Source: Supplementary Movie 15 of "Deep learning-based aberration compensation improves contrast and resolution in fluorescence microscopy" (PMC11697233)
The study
The authors train a neural network ("DeAbe") on images from the shallow side of image stacks that have been artificially blurred, then apply it to deeper, aberrated images from several microscopes and samples.

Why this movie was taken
It is one of three (Movies 15-17) testing the network on fast recordings of live animals. A day-1 adult C. elegans, lite-1(xu7) with ceh-24p::GCaMP6s::mKate2, is partially immobilized in cured polymer between coverslips. The head is imaged by instant SIM, in the GCaMP6s channel only (calcium sensor, brighter when calcium rises), at about 1.5 volumes per second with planes 1.2 µm apart. Top: raw data; bottom: the same data after DeAbe, with brightness rescaled over time. Both are XY views; whether they are projections or single planes is not stated in the available text. Colours appear to show intensity, from dark blue to yellow-white. Clock 0.0 to 708.4 s; scale bar 10 µm. Structures are not labelled.

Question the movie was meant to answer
How do the raw and processed recordings compare in visible structure and in calcium signal over time in a worm that can still move?

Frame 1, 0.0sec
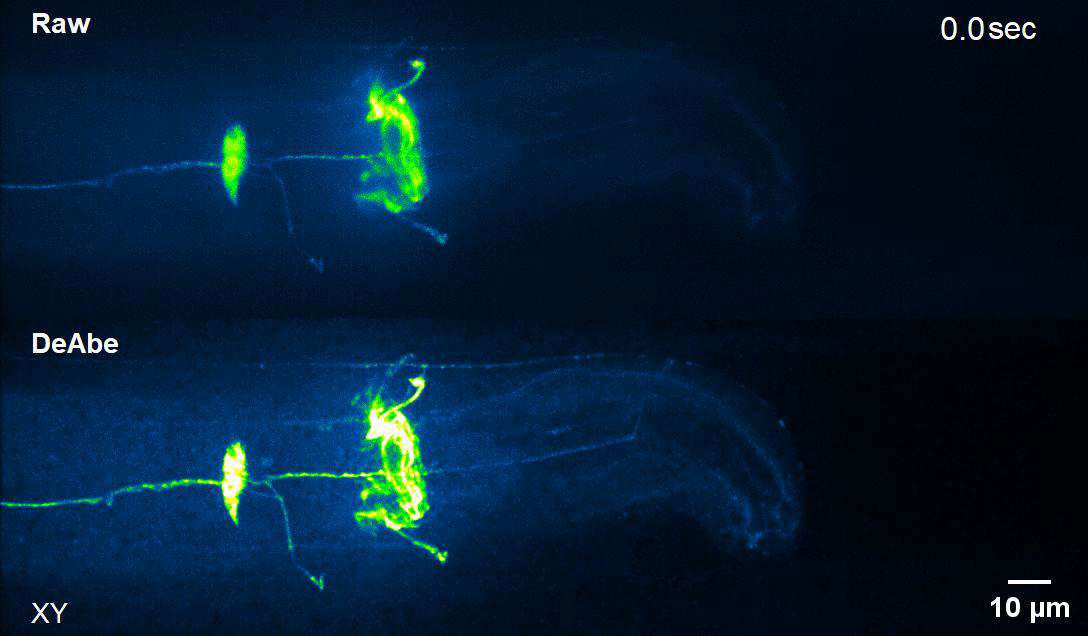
This is the head of a living adult worm, whose bending is driven by motor neurons wired through the nerve ring, the neuropil encircling the pharynx. In other work, ceh-24 is active in the cholinergic SIA and SIB neurons and the two ventral SMD neurons, all sublateral motor neurons, and in the pharyngeal muscle m8 (PMC5384828). SMDs help set head bends, and SIAs can drive the four muscle quadrants separately. When these cells depolarise, calcium enters and GCaMP6s brightens, while lite-1 loss blunts the worm's own response to the excitation light. The recording asks whether calcium signals can be followed as the head moves, before and after DeAbe.

The head is bent at this moment, its faint outline curving toward what is probably the nose. Strong GCaMP6s fills the looped bundle that is probably the ring with nearby somata, and a long process runs rearward from it. The compact spindle behind may be m8 seen edge-on, or a soma. DeAbe shows finer strands in the bundle and a thin forward process barely detectable in the raw data. Its greater brightness partly reflects rescaling, not calcium. One time point cannot separate activity from reporter abundance, so this is a baseline only.

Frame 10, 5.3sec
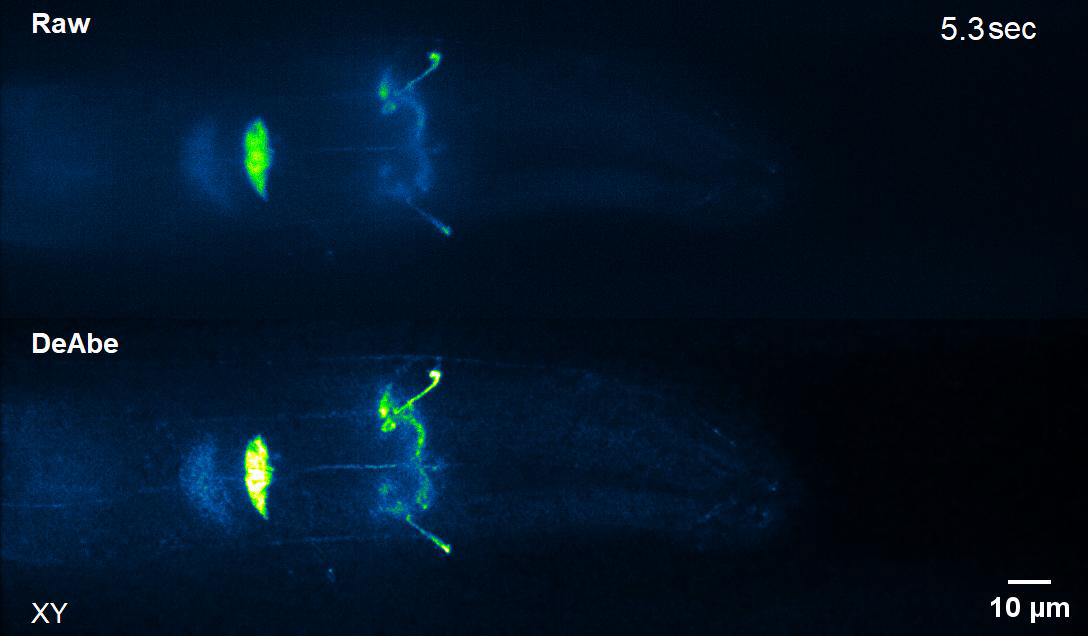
The ring neurons lose calcium quickly, and the head then swings from its deep bend to nearly straight. In the raw data the ring's GCaMP6s drops most within the first 1.3 s, from brighter than the spindle to much dimmer than it, while the nose is still curling tighter, so the fall begins before the head straightens. The half on the inner side of the bend loses the larger share of its bright strands, and the rearward process and its branch fade too. The surrounding body and even the medium also dim a little in that first step, and the spindle slips slightly, so fading background light may exaggerate the drop but is too small to account for it.

Calcium channels are probably closing as excitatory drive ends, leaving pumps to clear calcium. SMD or SIA/SIB neurons that had been holding the bend could be falling silent, but cell identities are unresolved.

By 5.3 s the ring's strands have also changed shape and the pharynx has slid forward about 6 µm. A crescent just behind the spindle and a fainter haze farther back have both brightened, with dark tissue between them. They may be the start of a calcium rise in the tissue behind the pharynx. The short lateral processes keep bright tips.

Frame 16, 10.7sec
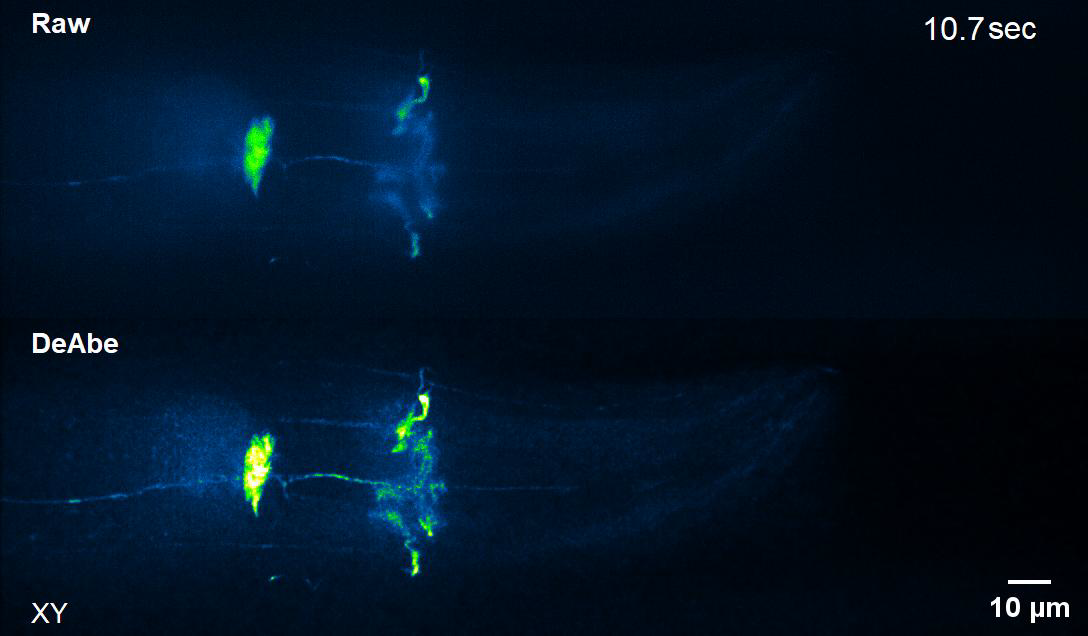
A tissue just behind the pharynx undergoes a calcium-like transient, probably the anterior intestine. The crescent beside the spindle and the haze farther back have merged by 6.7 s into a bright region nearly as wide as the body, in the raw data too, with a sharp front edge against the spindle. It then fades over about 5 s, first at the rear and last beside the spindle. Its position strengthens the m8 reading of the spindle. Two starting places suggest that the foremost gut cells fired partly on their own, rather than only after a rise from behind had swept through the cells between.

In other work, intestinal calcium waves travel forward and pace the defecation programme, roughly every 45 s even in immobilised worms (PMC9120479). Intestinal expression here would be off-target, and defecation is a guess that recurrence at such intervals would support. Movement into view could contribute.

Meanwhile the head bends sharply again at 6.7 s, straightens, and by 10.7 s extends toward the opposite side. The ring's GCaMP6s stays low without an obvious transient for this reversal, though its lateral processes buckle as the tissue deforms. The rearward process becomes clearer, through calcium or repositioning.

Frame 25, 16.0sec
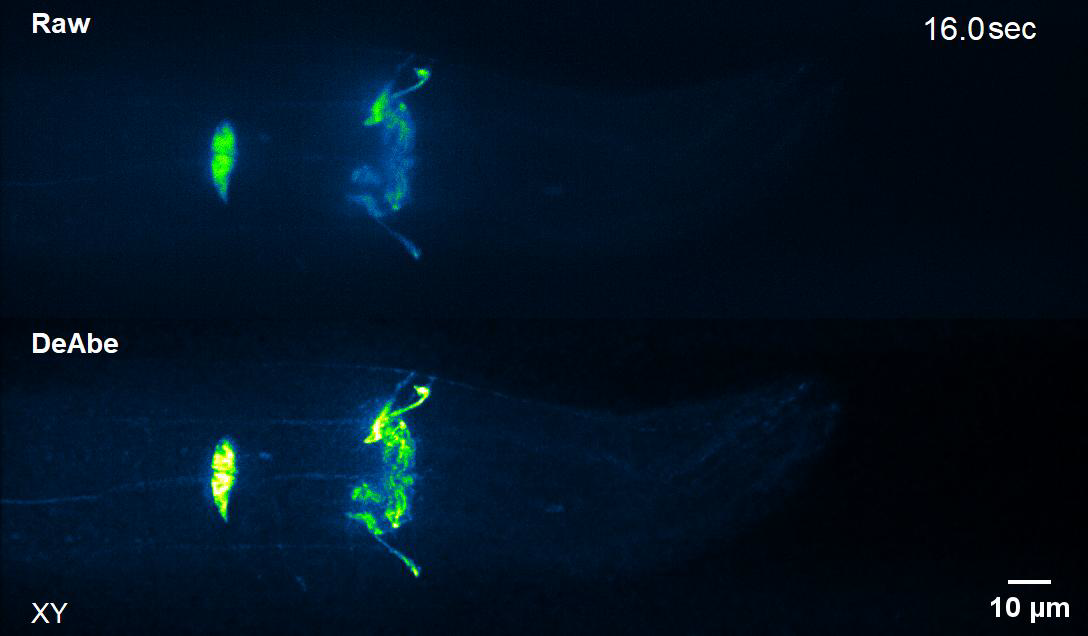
The head muscles drive another full swing without a calcium transient in the ring neurons that follows it. The head straightens by 12.0 s, bends to the opposite side by 14.7 s and is back by 16.0 s. Raw GCaMP6s in the ring instead recovers gradually from 10.7 s to 14.7 s, well short of its first level, and then holds whichever way the nose points. A slow return of calcium in these neurons could do this, but so could the ring's strands overlapping more as the pharynx slides. Motor neurons other than these, or calcium changes too small or brief for GCaMP6s, could drive the bends.

Meanwhile the pharynx probably slides rearward inside the body wall: the ring shifts back about 5 µm and the spindle about 8 µm. The outer tips of the lateral processes move much less, so processes that were buckled at 10.7 s are pulled straight and slant forward. They are probably axons tethered near the body wall, perhaps where they join the sublateral cords.

The presumed intestinal signal is gone by 12.0 s, which fits a brief transient. The rearward process also straightens and fades, through lower calcium or a depth shift.

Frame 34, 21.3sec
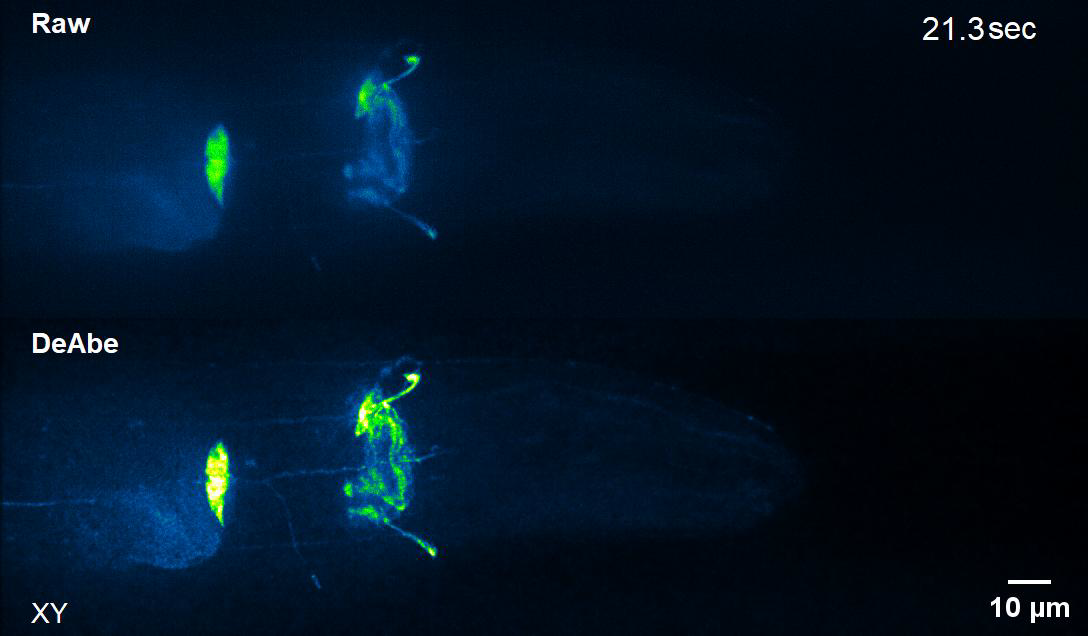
The presumed anterior intestine brightens again, this time from behind forward. GCaMP6s is first a weak haze at the rear of the view at 18.7 s, extends toward the spindle at 20.0 s, and by 21.3 s fills a rounded region with a sharp front edge against it, in raw data too. That progression fits a calcium wave spreading between gut cells, though the tissue coming into focus could contribute. The signal now occupies mainly one side, perhaps only some of the front gut cells. It returns about 15 s after the last peak, weakening my defecation guess, since that programme usually cycles every 45–60 s.

The head muscles meanwhile bend the nose one way by 17.3 s, straighten it, curl it sharply the same way at 20.0 s and relax. The ring again shows no clear transient. The spindle advances about 7 µm, then returns, suggesting that the pharynx slides both ways. The rearward process sharpens while forward and fades on return, favouring a depth change over calcium.

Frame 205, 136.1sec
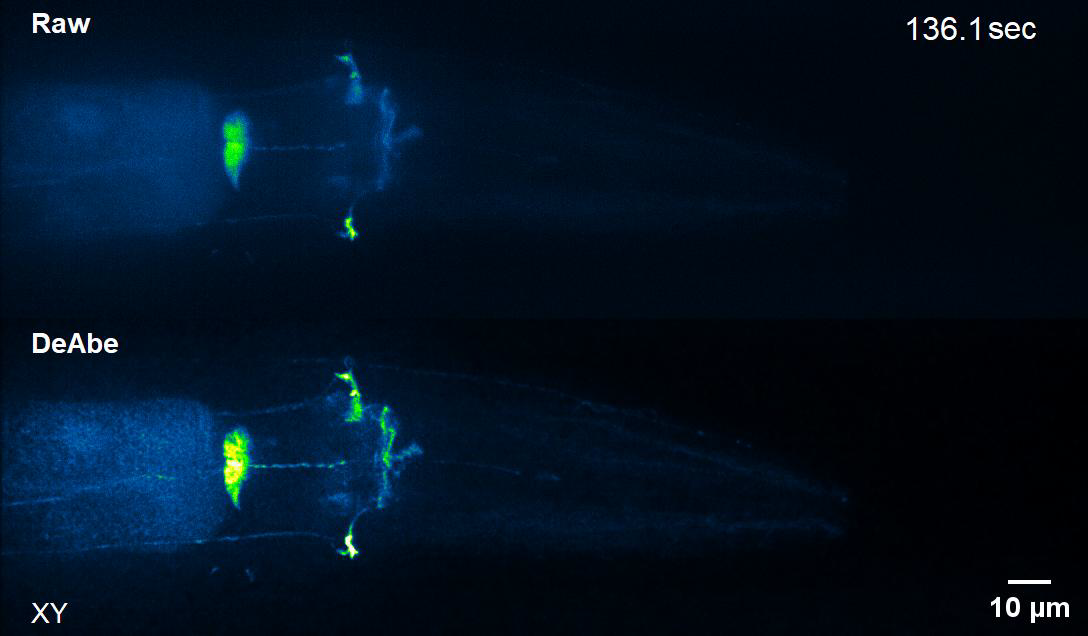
The anterior intestine is still producing calcium transients nearly two minutes later. Between 21 and 136 s its front end fires every 15 to 21 s. GCaMP6s is high at 114.7 s, nearly gone by 120.1 s, and back across the gut's width by 133.4 to 136.1 s. The spindle sits in almost the same place at 130.7 s, when the gut is dark, as at 133.4 s, when it is bright, so calcium explains this better than movement into view. That rhythm is too fast for the typical defecation cycle.

A neuron on one side also shows a probable calcium rise. From 132.1 s, and strongly by 133.4 s, its lateral process and a fine cord running rearward brighten in raw data, though the process was dim at nearly the same position at 130.7 s. The nose bends toward that side, as a ventral SMD would predict if that side is ventral, but SIA/SIB or a depth change remain possible.

The pharynx slides rearward about 30 µm from 120.1 to 130.7 s, while the process tips shift about 10 µm the other way and their slant reverses. The tips are therefore attached to something other than the pharynx, probably the body wall. The ring is dimmer than at 21.3 s while the spindle has changed little. Much of that fall came at about 50–70 s as the pharynx shifted forward and the ring opened out, so the changed view and lower neuronal calcium are hard to separate.

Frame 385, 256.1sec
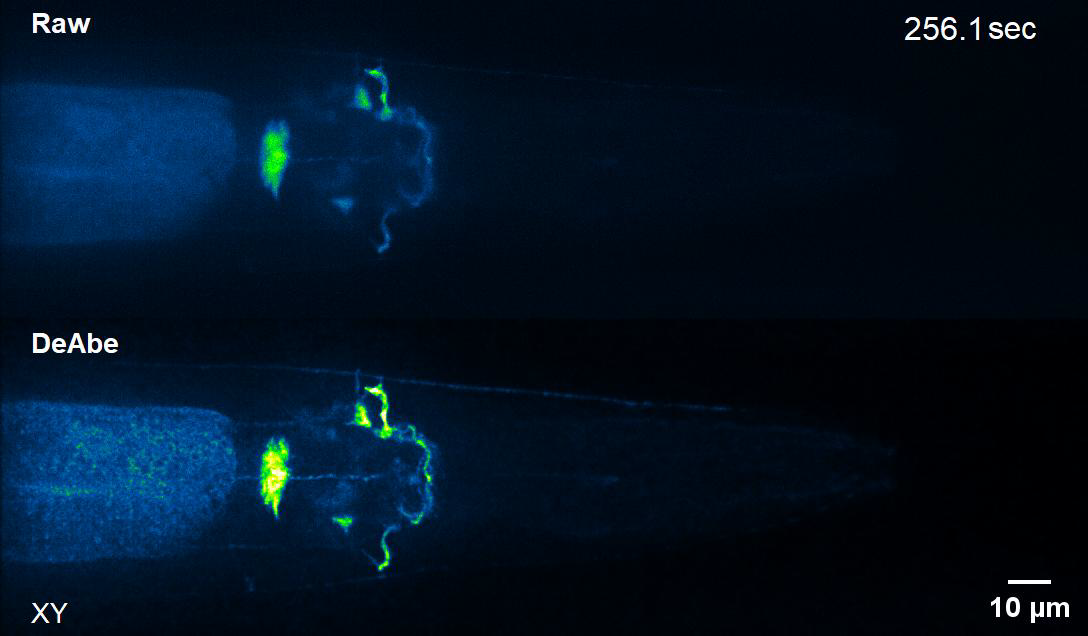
The anterior intestine is still firing repeated calcium transients after four minutes. GCaMP6s fades from 234.8 s, lingers at the gut's front end at 237.5 s, and is gone by 240.1 s; it then refills the gut's width between 253.5 and 256.1 s, in raw data too. The front cells are the last to recover, consistent with a back-to-front spread. The two onsets are about 24 s apart, slightly slower than the 15 to 21 s of the first two minutes but still faster than typical defecation timing.

Small puncta remain where the gut has dimmed, probably autofluorescent gut granules. They strengthen the intestinal identification and show that the tissue stays in view, so falling calcium explains the dimming better than movement.

The side process bright at 136.1 s is now dim. A rearward cord on the opposite side brightens from about 247 to 251 s, starting while the nose is bent away from it and fading by 252–253.5 s while the nose points toward it, so its link to bending is weak. The spindle stays about as bright as before, arguing against strong bleaching.

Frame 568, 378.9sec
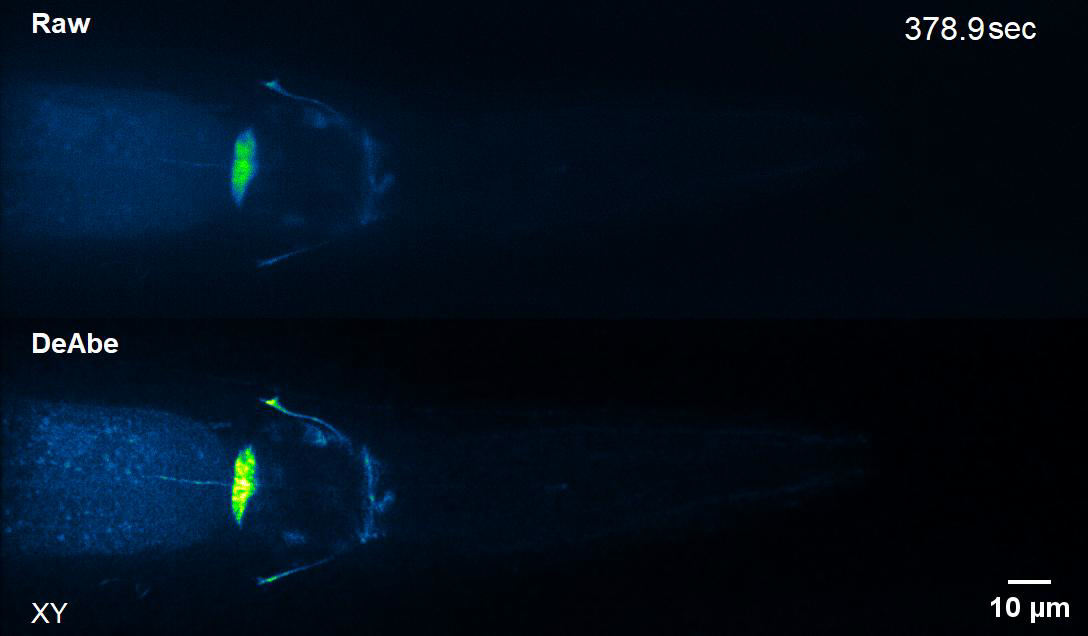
The anterior intestine is still cycling its calcium after six minutes. GCaMP6s fades from 356.2 s, is nearly gone by 361.5 s leaving only the granules, and returns from 373.5 s. At 376.2 s its front still lies well behind the spindle, but by 378.9 s it has reached the spindle while the rear dims. This supports a back-to-front wave, repeating after about 24 s.

The labelled head neurons have become quieter. The ring's raw GCaMP6s falls mainly between about 285 and 305 s and does not return to its earlier level, even when the pharynx sits where it did before, while the spindle and the gut transients carry on. An abrupt fall confined to the neurons fits lower calcium better than bleaching, which should be gradual. At 361.5–364.2 s the head takes up a buckled posture like that at 256.1 s, yet the formerly bright side process and its neighbouring soma are much dimmer in raw data, so posture alone does not explain it, though depth could contribute. Gut calcium was high in that posture before and low now, so posture does not set it.

Between 356.2 and 361.5 s the head shortens: the nose and pharynx move rearward by about 10 µm while the process tips advance, again as if they travel with the body wall.

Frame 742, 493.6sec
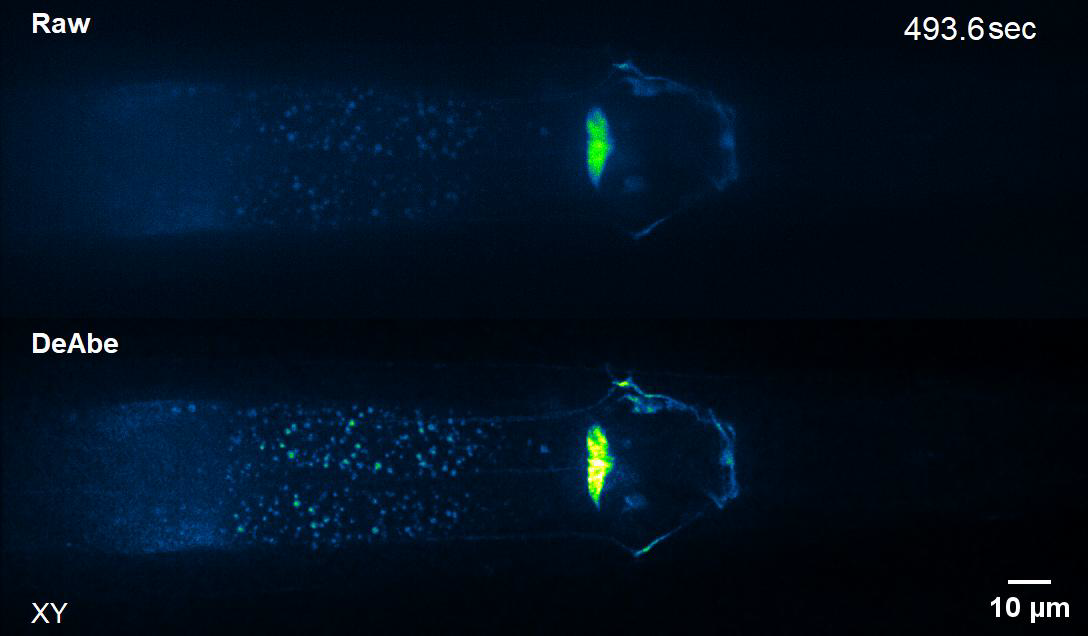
The anterior intestine is now sending calcium waves forward about every 11 to 15 s, but its front cells answer only every second one. The worm retracts sharply at 388–391 s, springs forward and then creeps until it sits about 80 µm further along, exposing more gut. From 399 s, waves entering from the rear reach the spindle (about 402, 430, 454 and 476 s) in strict alternation with waves that die 60–80 µm behind it (about 414, 440, 460 and 484 s). The interval between transients beside the pharynx is therefore about twice the interval of the waves arriving from behind.

The nearly motionless pharynx rules out movement as the cause. Between 472.2 and 474.9 s the GCaMP6s front advances roughly 40 µm in raw data, about 15 µm/s, reaches the spindle by 477.6 s, and the gut then clears from behind until it is dark at 488.2 s. Straight edges across the gut suggest cell boundaries, where gap junctions probably relay the signal. A weaker wave enters at 480.2 s, while the front cells are still bright, and dies by 485.6 s. The next, entering at 490.9 s, has just reached that same place. The front cells are probably still recovering when each alternate wave arrives, although those waves are also weaker before they stop.

The ring brightens only while squeezed rearward at 388–391 s and shows no clear transient otherwise. Paired cords running rearward, probably sublateral SIA/SIB axons, are resolved mainly after DeAbe.

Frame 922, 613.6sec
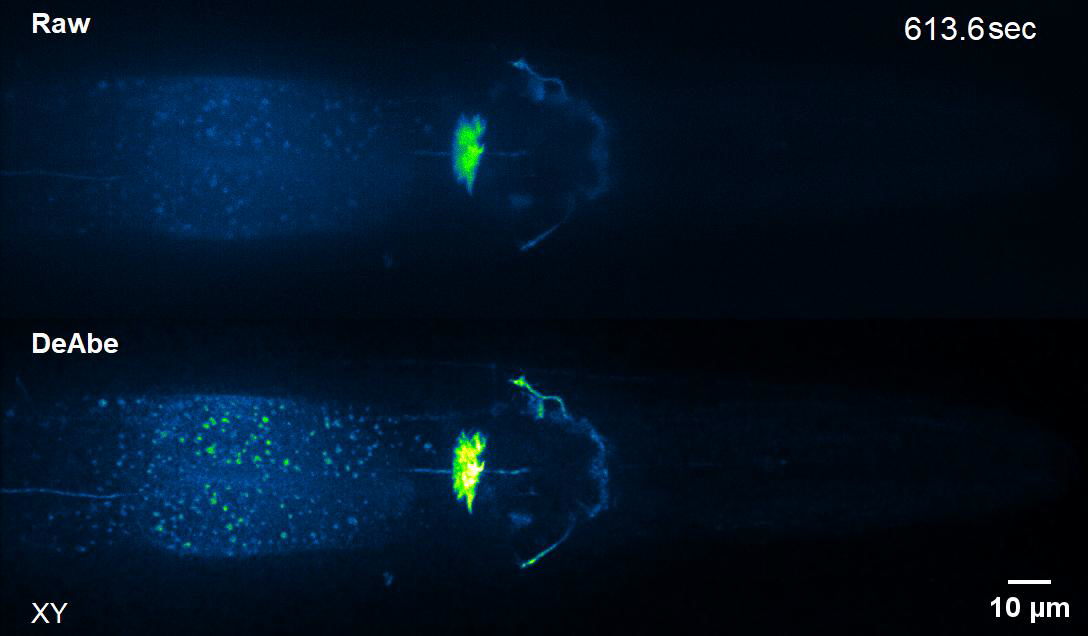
The anterior intestine is still sending calcium waves forward after ten minutes, but the regular alternation has loosened and the front cells once fire in the opposite direction. After a wave that reaches the spindle at 499 s and one that dies at 504 s, the next (515–523 s) creeps forward weakly. At 524.3 s a patch lights beside the spindle on one side, and by 528 s the signal has spread rearward from it over about 90 µm in raw data. The foremost gut cells can therefore start a wave, perhaps set off late by the weak one.

Forward waves then return, reaching the spindle at about 551, 582 and 615 s, with failures between them. A weak rise enters at 600.3 s, halts roughly 65–70 µm behind the spindle and is gone by 605.6 s. Another enters at 611.0 s, no brighter at first, but grows as it advances, and by 613.6 s has nearly reached the spindle while the rear dims. The pharynx moves only a few micrometres meanwhile, so movement cannot explain it. A weak start alone does not decide failure here, which favours slow recovery of the front gut cells.

The ring shows no clear transient, and the spindle remains bright. Its edge turns ragged at 613.6 s, probably because the pharynx moves, perhaps pumping, while one volume is acquired. As the ring slides rearward, one lateral process buckles again. A thin cord along the midline is now visible in raw data; a roll of the body could reveal it, so higher calcium is not established.

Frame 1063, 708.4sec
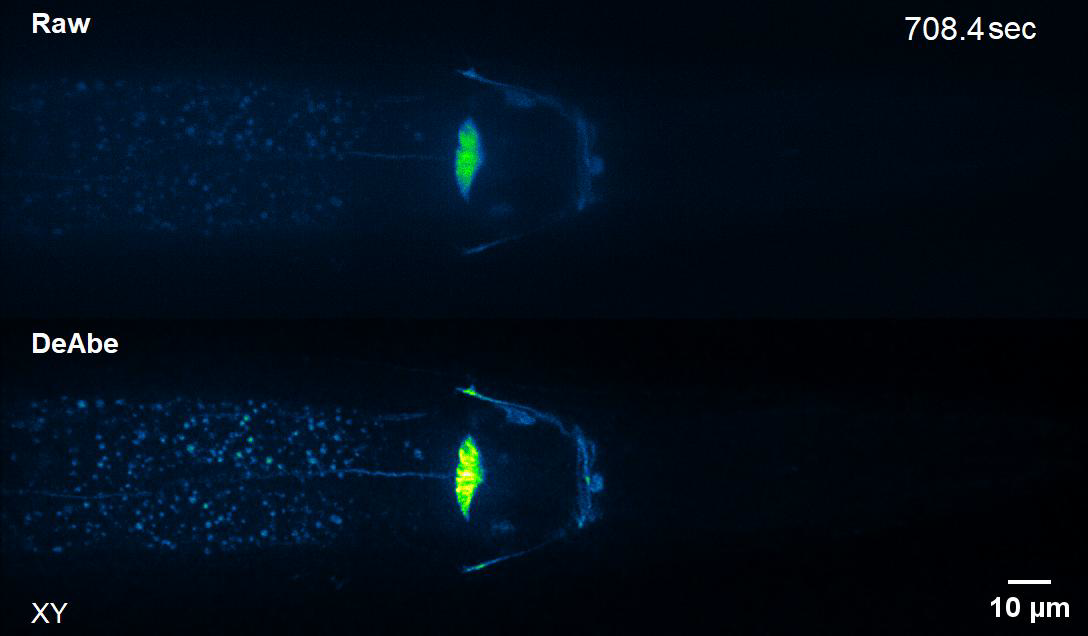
The anterior intestine completes one calcium wave, then starts another that fails. At 685.7 s GCaMP6s already fills the front gut cells while the rear is dark; it is strongest against the spindle at 688.3 s and gone by 693.7 s. A weaker rise enters at 700.4 s, halts about 75 µm behind the spindle and has largely faded by 703.0 s. Since 613.6 s the front cells have fired only at about 615, 642 and 680 s, with a wave failing at 664 s, so they now answer every 27 to 39 s. They also stay bright for 11 to 12 s at a time, against 8 to 9 s over most of the recording. Slower recovery there fits the failures, although a weaker start remains possible.

From 691.0 to 697.7 s the pharynx and ring slide forward about 10 µm while the upper process tip moves slightly rearward, pulling the buckled process straight. After DeAbe, a faint fibre links that tip to a rearward cord at 697.7–700.4 s, supporting a join with a sublateral cord. The ring shows no clear transient. The spindle's edge becomes smoother, perhaps because pharyngeal motion has eased.

